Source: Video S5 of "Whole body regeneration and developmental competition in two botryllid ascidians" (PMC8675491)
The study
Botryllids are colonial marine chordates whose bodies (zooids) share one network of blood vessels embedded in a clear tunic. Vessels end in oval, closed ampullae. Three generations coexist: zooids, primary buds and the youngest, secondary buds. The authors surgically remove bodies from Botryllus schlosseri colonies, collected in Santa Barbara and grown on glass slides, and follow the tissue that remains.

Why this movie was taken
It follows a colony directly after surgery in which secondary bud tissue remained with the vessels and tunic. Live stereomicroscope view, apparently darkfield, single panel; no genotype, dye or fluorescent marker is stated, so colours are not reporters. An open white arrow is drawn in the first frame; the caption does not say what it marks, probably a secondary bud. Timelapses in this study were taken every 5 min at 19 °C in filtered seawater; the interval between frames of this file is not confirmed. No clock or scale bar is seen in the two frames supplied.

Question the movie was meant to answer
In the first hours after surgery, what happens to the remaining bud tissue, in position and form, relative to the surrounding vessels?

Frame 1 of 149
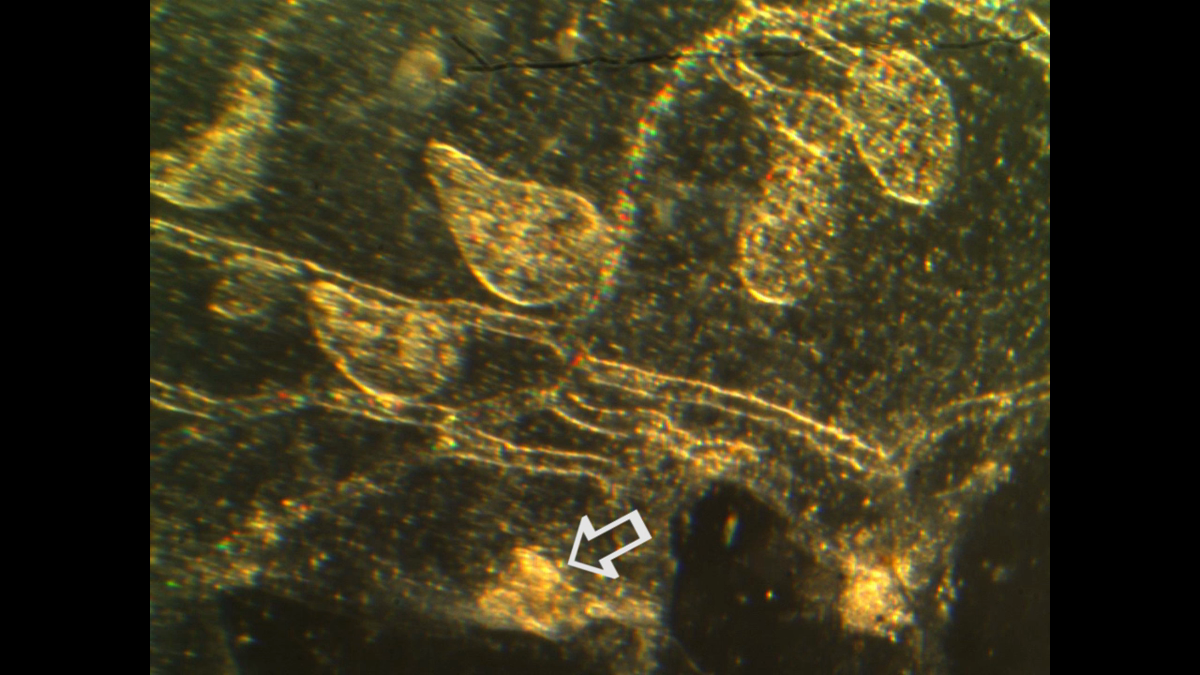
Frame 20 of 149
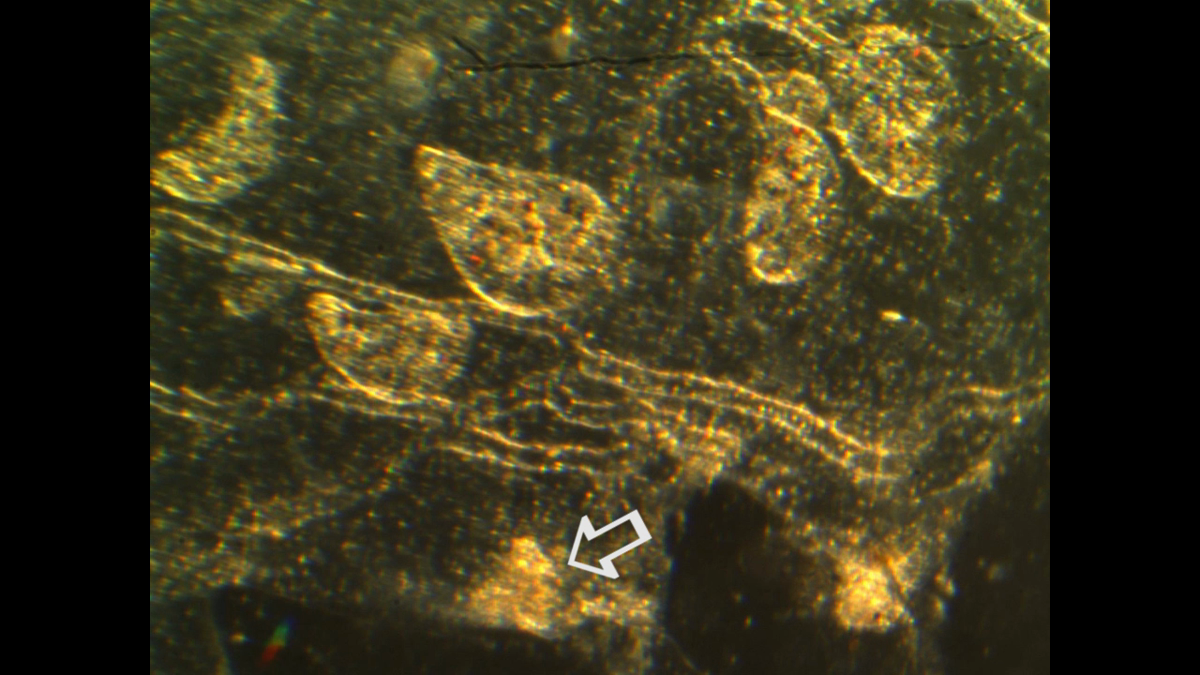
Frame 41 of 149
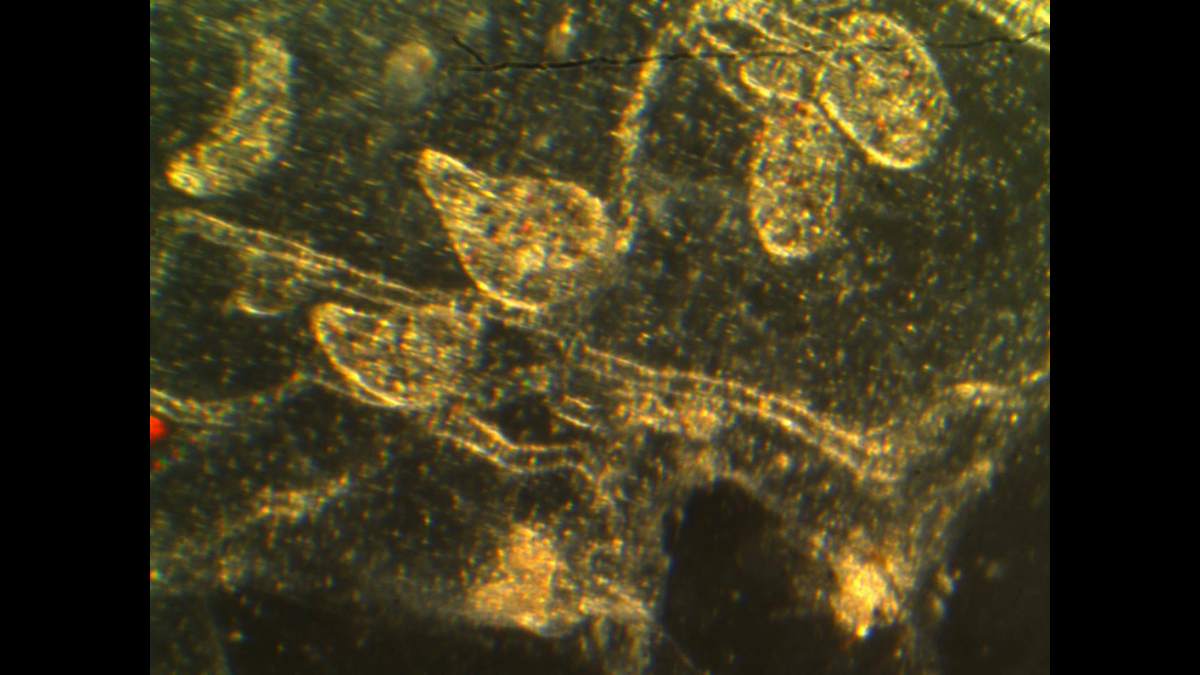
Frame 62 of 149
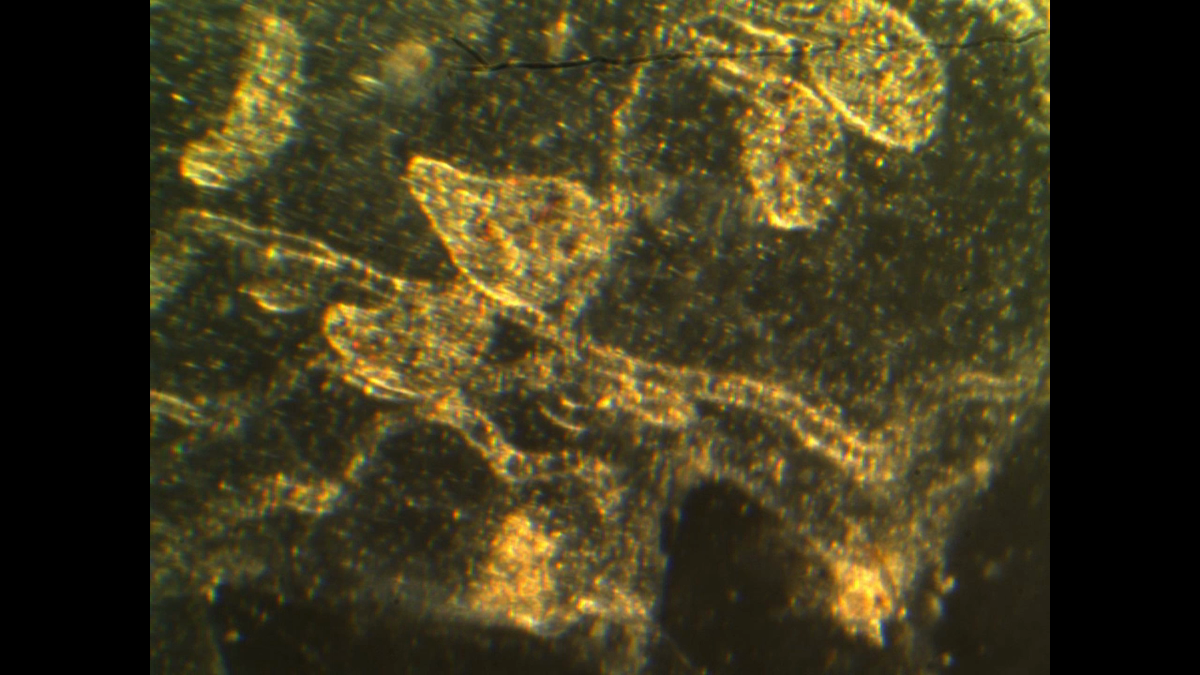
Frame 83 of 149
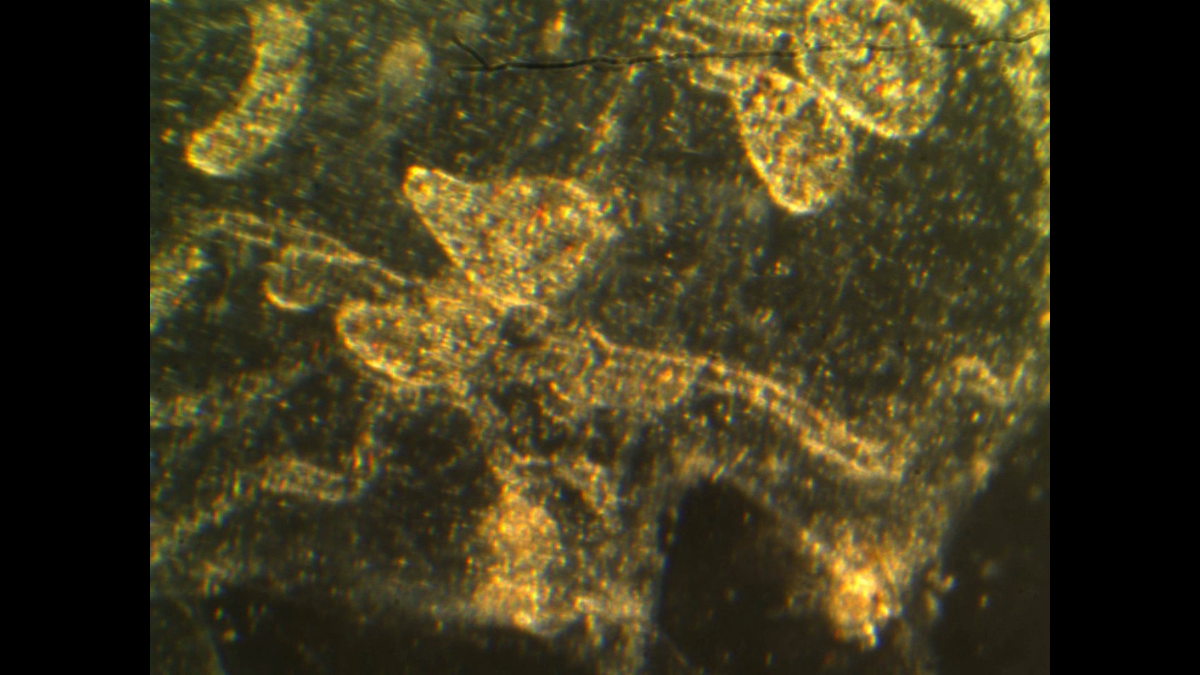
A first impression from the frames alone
Two wound-margin masses behave oppositely although both have a vessel nearby. Seen: the arrowed mass extends, meets a vessel, splits, and sends a compact part to the junction. The second mass stays at its wound edge. The main vessel's far end forms a fixed V pointing toward the second mass, at a distance roughly comparable to the first mass's starting gap. Inference: being near a vessel is not enough to trigger movement. Tissue identity, viability, attachment to the wound edge, or local vessel tension could decide it. The two masses therefore act as an imperfect internal comparison for the study question.

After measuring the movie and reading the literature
Bud leaves the wound; neighbouring lump stays put
In one film of a sea squirt colony after surgery, an arrowed bud moves from the cut edge to the blood vessels while a second bright lump, about as far from a vessel, stays at the edge, probably because it is surgical leftover and not a bud, though this was not tested.

After surgery on this colony two bright masses sit on the cut edge, each with a vessel nearby. One travels to the vessels and the other stays. What the second mass is, whether it lives and whether it lies at the same depth were not tested and cannot be from this film. This is one movie with one mass of each kind.

The behaviour is real. The film holds 50 distinct exposures. The arrowed mass starts 73 px from the nearest vessel wall and closes the gap at about exposure 25-28; it then divides into a compact part that moves on to the junction and a residue at the margin. The second mass starts 76 px from the tip of the V-shaped vessel and is 77 px away near the end. It drifts sideways with the wound margin, ending about 2 px from where four edge landmarks would carry it. It is not wholly unchanged: its lower fringe lengthens and its dim outline grows, while its brighter area holds steady. The V also shifts a little.

I first took the second mass's persistent surface pattern as a sign of inert material. Repeating the measurement with a wider search weakened that. The second mass and bare edge tunic both score 0.86, an ampulla 0.54 and the moving dome 0.65, but the base of the arrowed mass also scores 0.86. Stillness therefore says nothing about life. Colour does not separate the masses either.

The main evidence on identity is the outcome in the paper. Fig. 5G shows the same field before the movie, in an experiment described as an isolated secondary bud. At 6 and 12 days there is one zooid, on the side where the arrowed mass went, and by eye no comparable body at the second mass's spur. In the paper's three-bud example all three buds were visible at day 7. A surgical remnant or clot is the likeliest account (inference, about 0.7); an injured, immobile bud fragment is the main rival (about 0.2).

The comparison is therefore uncontrolled. It shows that one lump near a vessel did not move within the film; it does not show why. That the kind of tissue left decides the outcome is already in Table 1, and Ricci and colleagues filmed fragments moving to vessels and saw double-layered vesicles approaching and fusing. What remains is one measured static neighbour of unknown identity. Neither other movie opened (0 of 2) gave a matched pair. Vital staining or histology of both masses would decide it.

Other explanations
1. Live but injured bud or primary-bud fragment that cannot migrate (about 0.2). For: fragmented secondary buds reach a zooid in 1 of 16 and partial primary buds in 0 of 20; texture cannot exclude life. Against: nothing comparable seen at its site at day 6.
2. Healthy bud, tethered or moving later (about 0.06). For: film lasts hours only. Against: one zooid at days 6 and 12; rival buds visible at day 7 in the paper's example.
3. The vessels differ, not the masses (about 0.04 as main cause). For: the vessel wall near A approaches by about 12 px over k10-k22 (y=469 to 481), while the V moves slightly away. Against: A's front advances 19 px in the same span (530 to 511) and more than 150 px overall. A contribution is not excluded.
4. Focus, drift or repeated frames as the cause: rejected. B stays with four edge landmarks while A leaves them.
5. B at another depth than its vessel: not testable in a two-dimensional film; it would undo the matched-distance comparison without contradicting the explanations above.

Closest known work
PMC8675491 (source, opened). Same: secondary buds migrate and fuse within hours; outcome depends on tissue left (intact secondary bud 48%, fragmented 6%, partial primary bud 0%, Table 1). Differs: B is not discussed.
PMC8882763 (Ricci et al. 2022, opened), nearest outside paper. Same: in B. schlosseri, 50-70 µm fragments near the cut move to vessels, are surrounded and become zooids (9 colonies filmed every 5 min); double-layered vesicles seen approaching and fusing. Differs: no moving and static pair at equal distance in the passages read.
LEFT AS NEW: one measured example of a static neighbour at a similar distance from a vessel, of unknown identity.

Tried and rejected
Texture as a sign that B is inert: withdrawn as evidence on viability. The low values for A in checks partly reflected search windows of 6-8 px; the wide-search repeat narrows the difference and shows the base of A as stable as B.
Whole-frame and box registration for drift: unreliable; replaced by landmark tracking.
First gap measurement for A: failed, zero everywhere; redone.
Colour as an identity marker: not discriminating.
Rust patch in 5H-I as B's remains: by eye it lies two to three times farther from the notch than B did; not accepted, not excluded.
Searches for work on buds or debris left at the wound: only PMC8882763 was close.

